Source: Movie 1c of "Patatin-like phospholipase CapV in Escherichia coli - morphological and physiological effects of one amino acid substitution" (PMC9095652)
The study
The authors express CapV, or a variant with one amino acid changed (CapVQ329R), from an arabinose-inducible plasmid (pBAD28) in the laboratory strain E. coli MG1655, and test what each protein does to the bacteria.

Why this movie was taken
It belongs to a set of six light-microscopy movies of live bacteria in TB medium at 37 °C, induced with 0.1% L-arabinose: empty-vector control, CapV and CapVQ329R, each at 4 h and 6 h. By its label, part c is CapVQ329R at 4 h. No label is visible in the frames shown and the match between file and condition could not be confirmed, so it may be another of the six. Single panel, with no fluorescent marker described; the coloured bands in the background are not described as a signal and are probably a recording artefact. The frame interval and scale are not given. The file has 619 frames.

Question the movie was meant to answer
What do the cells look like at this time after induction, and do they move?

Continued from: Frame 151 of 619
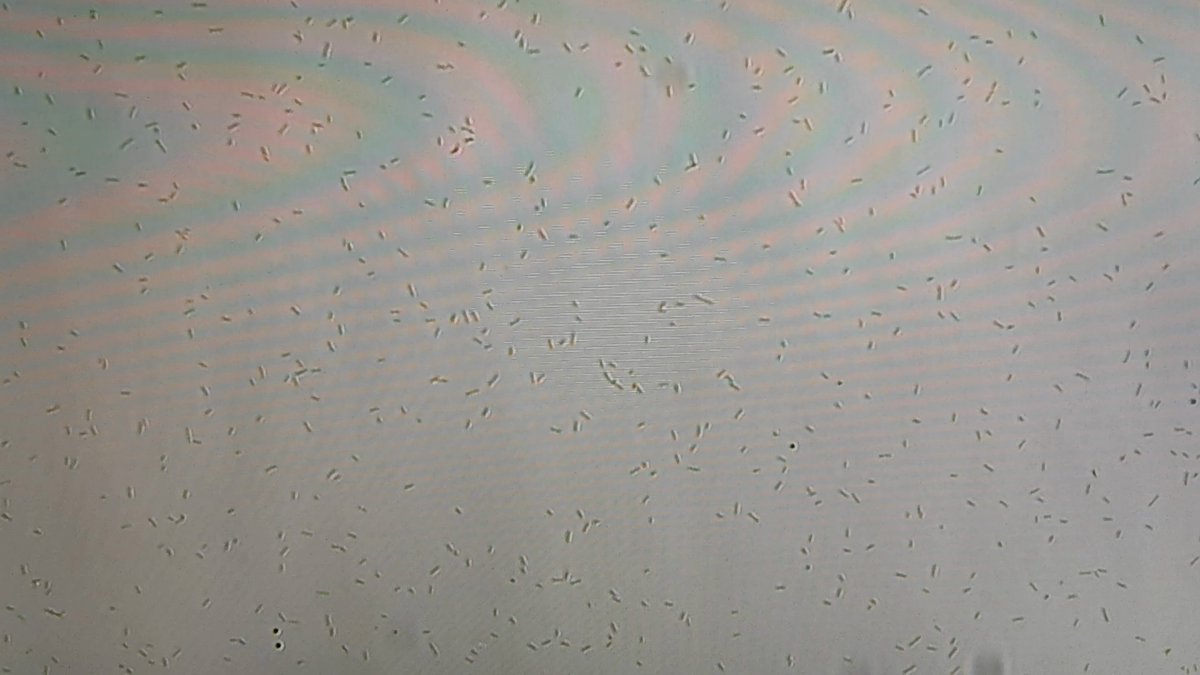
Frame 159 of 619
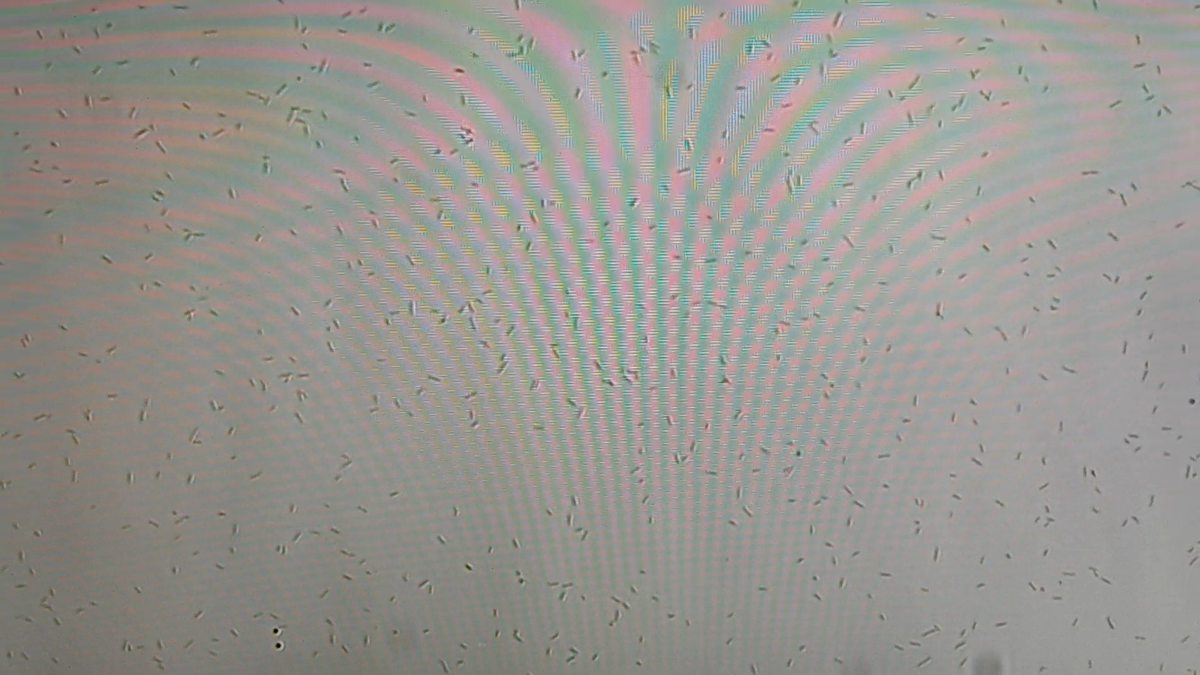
The bacteria show a clear mixture of swimming and attached cells. The longer rod right of centre keeps sliding along its own axis and covers a little over half its length. That is the same pace as the other swimmers, so it is not unusually weak; its great length only makes the advance look small. Meanwhile several short rods above and below it hold both position and tilt, as do about one in five across the field, and the two dark spots stay put. These stationary rods are attached to or hindered by the glass. Movers keep their headings from step to step and neighbours share none, so a local current is an unlikely cause.

Above them, two rods that met in a V come apart into separate cells with a gap between, and a touching chain near the centre also rearranges. These look like chance contacts loosening as cells swim past one another, not septation. All readable cells remain short, so there is still no sign of a division block, although the stronger bands obscure some central outlines.

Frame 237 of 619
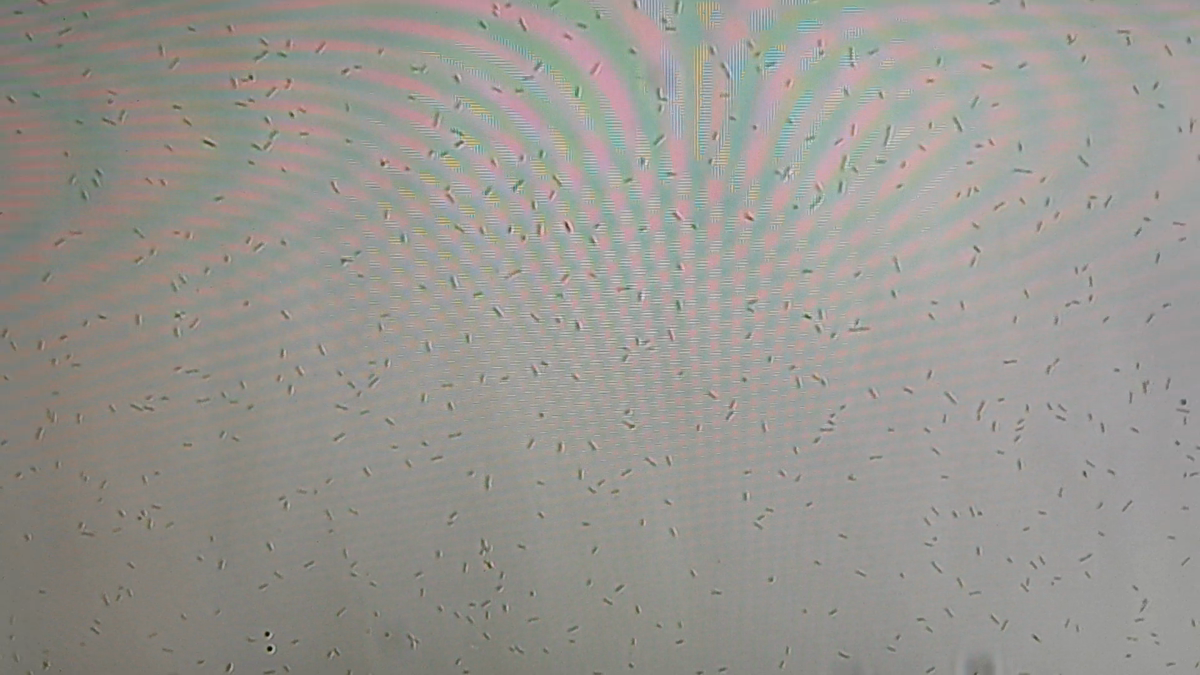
The bacteria keep swimming across the field, and the longer rod that had been sliding right of centre gives an easily followed example. It holds one nearly straight track along its own axis and covers several of its own lengths, at an even pace close to that of the other swimmers. The two dark spots shift slightly the opposite way, so stage drift is not the cause. Lengthwise diffusion would not add up so evenly, and many other rods do the same on headings of their own: those followed for the whole interval include swimmers that travel six to nine cell lengths. Since neighbouring swimmers share no direction, the short rod that comes to lie against the longer one midway is more likely a passing or clinging cell than one carried in the same current.

About one rod in six ends where it began relative to the glass, so the attached cells, including the arc, are a lasting part of this population.

The rods remain short, the longest about twice the usual length, so a strong CapVQ329R division block is still not supported.

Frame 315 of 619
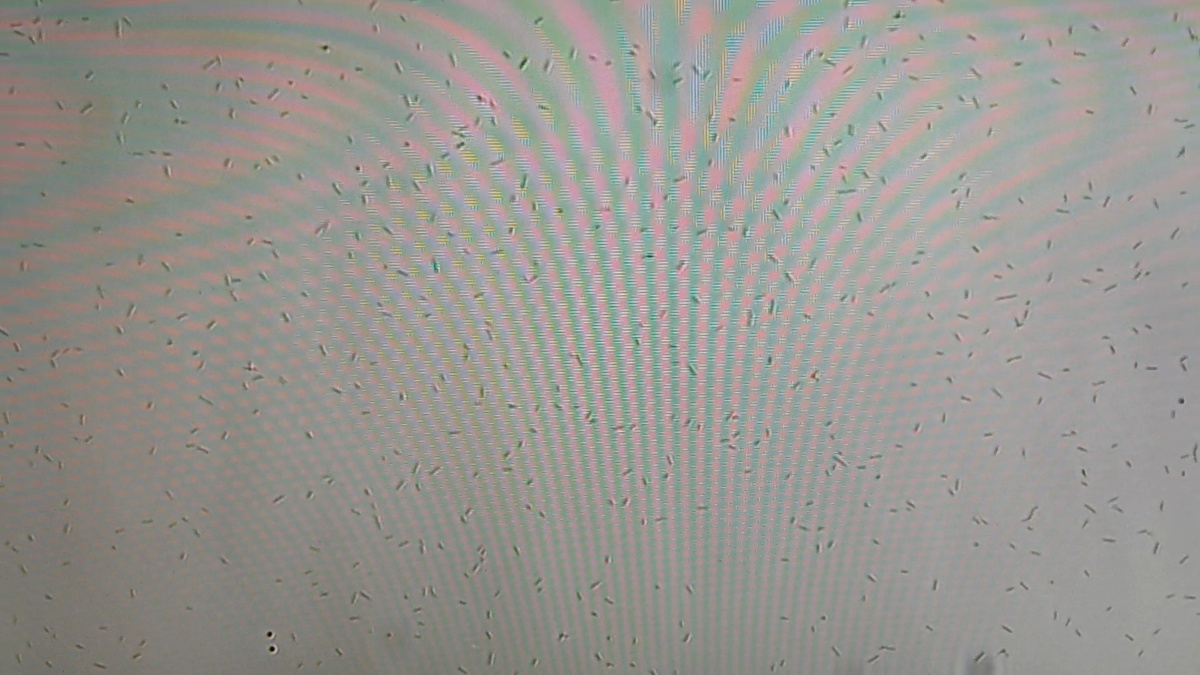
The bacteria keep swimming and mixing: cells followed through the interval include many that cover seven to ten cell lengths on smooth paths, while the two dark spots shift by less than a cell length. Swimmers near each other head different ways, so slow currents contribute little, and random jostling would not carry cells this far in one direction.

Not every cell joins in. About one rod in six stays at the same place on the glass from start to end, and the arc of short rods is still intact, so these cells are firmly attached and not merely slowed. One attached rod turns about a fixed point by about four full turns in a constant sense, which passive wobbling would not do. A flagellar motor held to the glass probably turns the body.

The cells arriving in view are again short and separate, the longest about twice the usual length, either predivisional cells or touching pairs. This repeated resampling makes a strong CapVQ329R division block still less likely here, although a mislabelled file and a weak or early effect both remain possible.

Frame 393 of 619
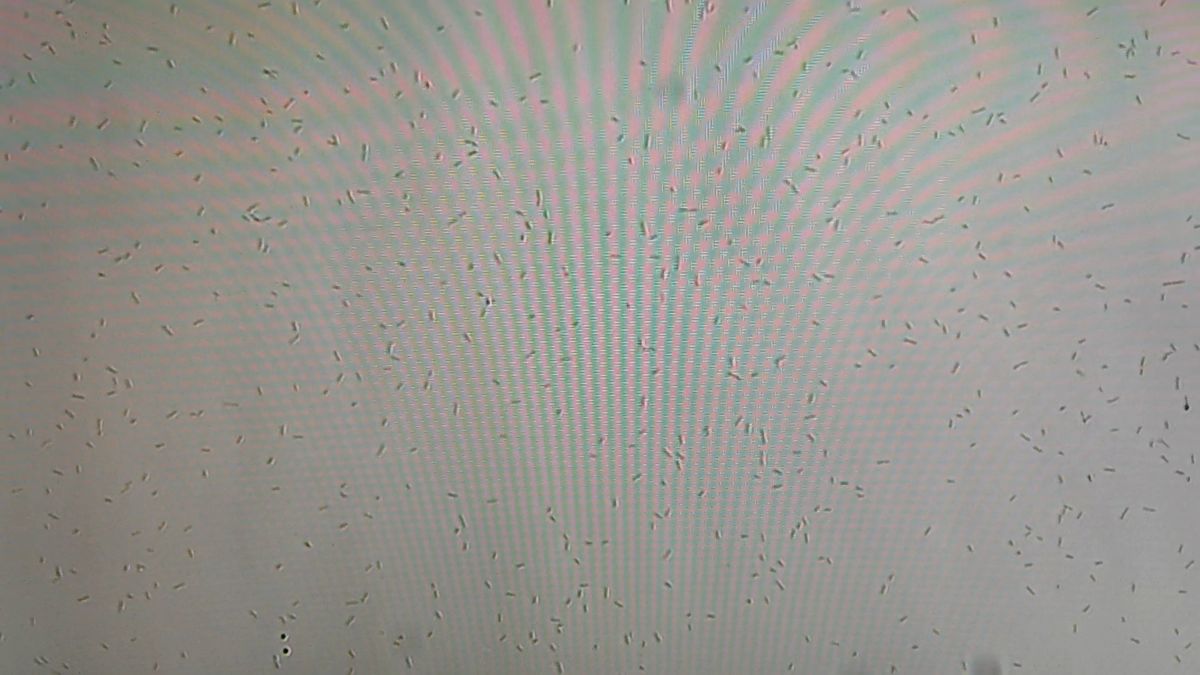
Swimming continues across the population, and a longer rod above centre shows it clearly. It follows a nearly straight, evenly paced track along its own axis for about eight of its own lengths. The two dark spots shift only about a cell length, mostly early and the opposite way, so stage drift cannot account for it, and random steps would not add up so steadily. It is not exceptional: other swimmers followed through the interval cover six to ten cell lengths, and neighbours move in unrelated directions, which rules out one shared current as the cause. Some paths are straight like this one, others bend into broad arcs.

About one rod in seven remains attached at the same place on the glass, and one attached rod near the edge of the field completes nearly four more turns, so at least some attached cells seem to have working motors.

Newly arrived cells are short, so a strong CapVQ329R division block is still not supported.

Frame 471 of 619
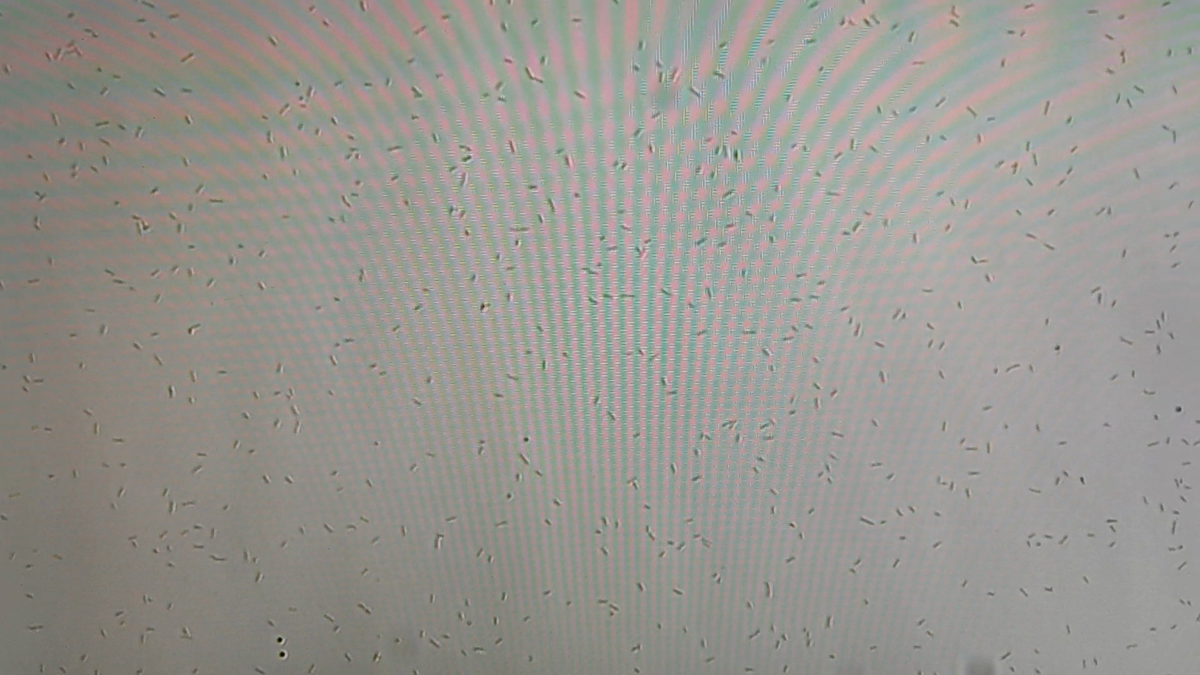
The bacteria keep swimming at the same pace. The longer rod above centre holds its nearly straight course along its own axis for about eight more of its own lengths, while the two dark spots shift by less than half a cell length. Such persistence is hard to obtain from random jostling, and swimmers nearby share no direction with it or with each other, so flow adds little to its progress.

Most other rods also swap neighbours by swimming, some over seven to ten cell lengths. About one in seven stays fixed to the glass through the interval, with the arc of short rods among them. The attached rod that had been spinning nearly stops for part of this time and makes only about one turn, which could mean a pausing motor, a tighter hold on the glass or a knock from a passing cell.

The cells remain short and separate, so neither filamentation nor a broad loss of movement from strong CapVQ329R activity is evident.

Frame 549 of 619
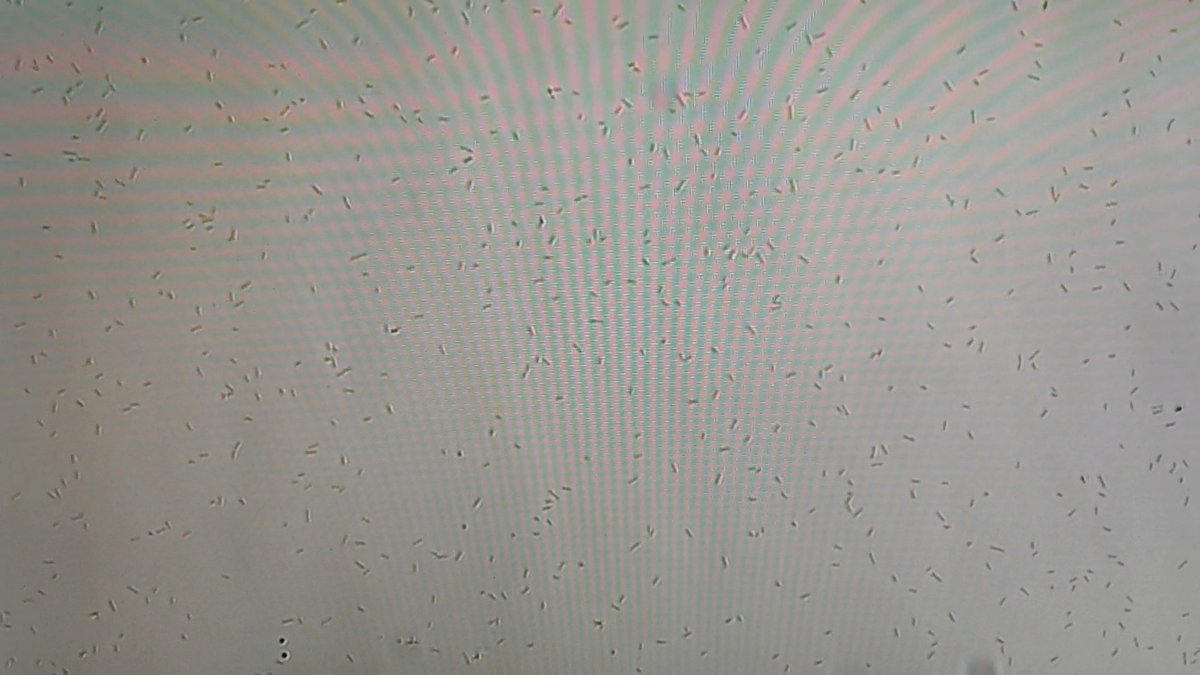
Flagellar swimming still drives most of the movement. Near the centre, a slightly longer rod again travels along its own axis on an almost straight, evenly paced path of several body lengths; whether it is the rod followed earlier is uncertain. Elsewhere swimmers cover up to eight to eleven cell lengths. The two dark spots shift by less than a cell length.

A compact dark body, perhaps a clump or debris, may travel broadly the same way as this rod, but that does not make a current likely. Swimmers near each other move in unrelated directions, and the average over all moving cells is close to zero, so liquid flow can carry only a small part of the motion.

About one rod in seven stays attached throughout. The spinning attached rod is turning again in its usual sense, though only about half as fast as before its slowdown.

Most other rods have been replaced by new neighbours. They are short and separate, so strong CapVQ329R filamentation remains unsupported.

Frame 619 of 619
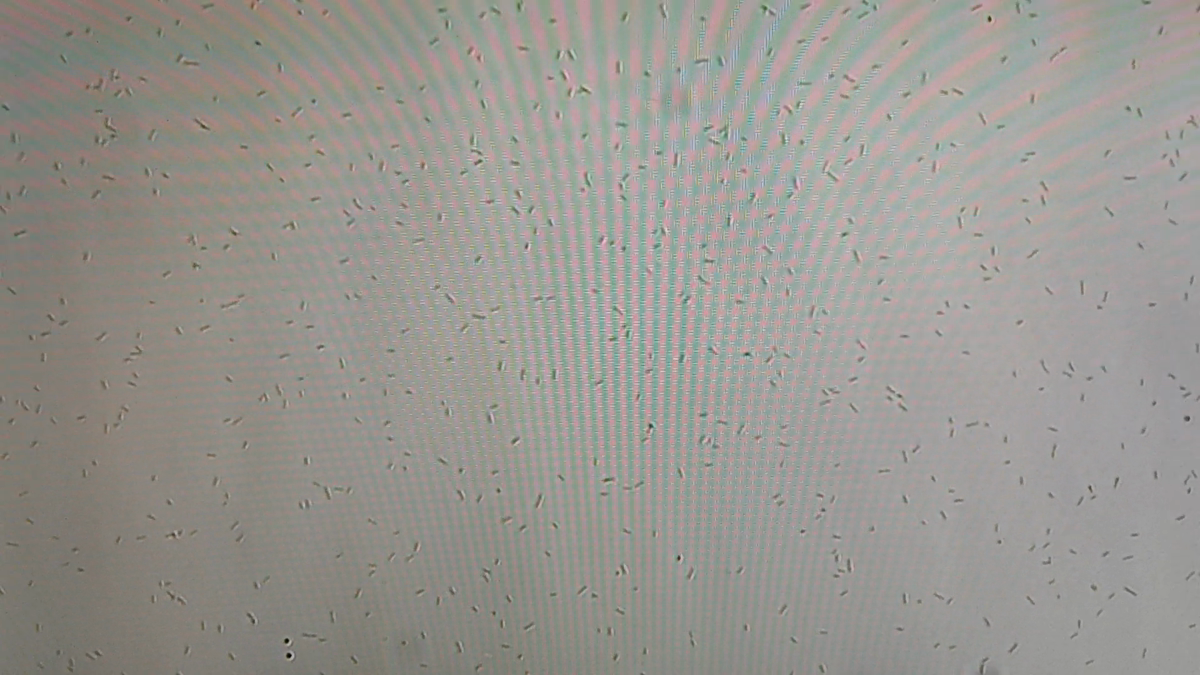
The bacteria keep swimming to the end of the movie. Cells followed through this interval include many that travel seven to ten cell lengths on independent courses, while the two dark spots move together by only about half a cell length. About one rod in six can still be matched from start to finish because it is attached to the glass, and the arc of short rods that has been fixed since the opening frames is still there. One short rod beside the blurred disc only creeps by about a cell length, so slow or hindered cells exist between these two groups.

The movie's question can therefore be answered for this population. The cells are short, the longest about twice the usual length, and most of them swim, at about a quarter of a cell length per distinct frame and mostly along their own axes. Their true speed remains unknown without a frame interval. No filaments appear. The population fits empty vector or wild-type CapV better than strong CapVQ329R activity, although a mislabelled file cannot be told from a weak effect by these frames alone.

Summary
*E. coli* elongates along its side walls and divides where the FtsZ ring directs septum building. Rotating flagella push flagellated cells through liquid. Published work reports that CapVQ329R, unlike CapV, blocks division independently of SulA and restricts flagella production and swimming. In this movie, more than 500 bacteria in view stay short and separate from frame 1 to 619, the longest about twice the usual length. Most of them swim. A mover advances about a quarter of a cell length per distinct frame, usually along its own axis, and keeps its direction from step to step, so net distance grows almost in proportion to elapsed frames over the first ten or so, far faster than diffusion allows. Neighbouring movers share no direction and their average movement is close to zero, so flow and stage drift are not the cause. One longer rod can be followed from 315 to 471 along some sixteen of its own lengths. About one rod in six is attached to the glass in any interval, and a small arc of short rods stays fixed throughout. A few attached cells spin in place, probably turned by a flagellar motor. Growth and septation were not seen.

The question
The movie answers it for the cells shown. Frames 1, 57, 147, 315 and 619 all show short, unfilamented rods. They do move, and roughly two thirds of the cells that can be followed are clearly swimming; the rest are attached, hindered or slow. True speed cannot be given without a frame interval. If the file plays at ordinary video rate, the pace would be about four cell lengths per second, plausible for *E. coli*. Another bright-field file of the set shows similarly short, moving rods, while two others show long filaments, so strong CapVQ329R filamentation would be obvious here. This population fits empty vector or wild-type CapV better. The file label is a weak guide: the files labelled parts a and b hold fluorescent time-lapse images instead. A shuffled label is therefore more likely than a missing CapVQ329R effect at 4 h, but the condition remains unconfirmed.

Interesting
First, a few attached cells rotate about a fixed point in a constant sense. One makes about 20 turns between frames 59 and 595, with a near stop around 405 to 443. I am fairly sure of the rotation; that a flagellum held to the glass drives it is the likely reading. Fast imaging with labelled flagella would show whether the stop is a motor pause, and whether CapVQ329R changes how many cells spin.

Second, some touching pairs separate within a few frames (59 to 61, 151 to 159), so apparent division pairs include chance contacts between swimmers. I am fairly sure of this for those cases. A membrane dye and labelled FtsZ would distinguish contacts from septating cells and improve division counts.

Third, longer rods do not swim noticeably faster, slower or straighter than short ones over about eight distinct frames, although they are easier to follow by eye. Within this modest range, up to about twice the usual length, length alone does not seem to hinder swimming. Confidence is moderate. Comparing filaments that have flagella with filaments that lack them would show whether lost swimming under CapVQ329R comes from cell length or from missing flagella.

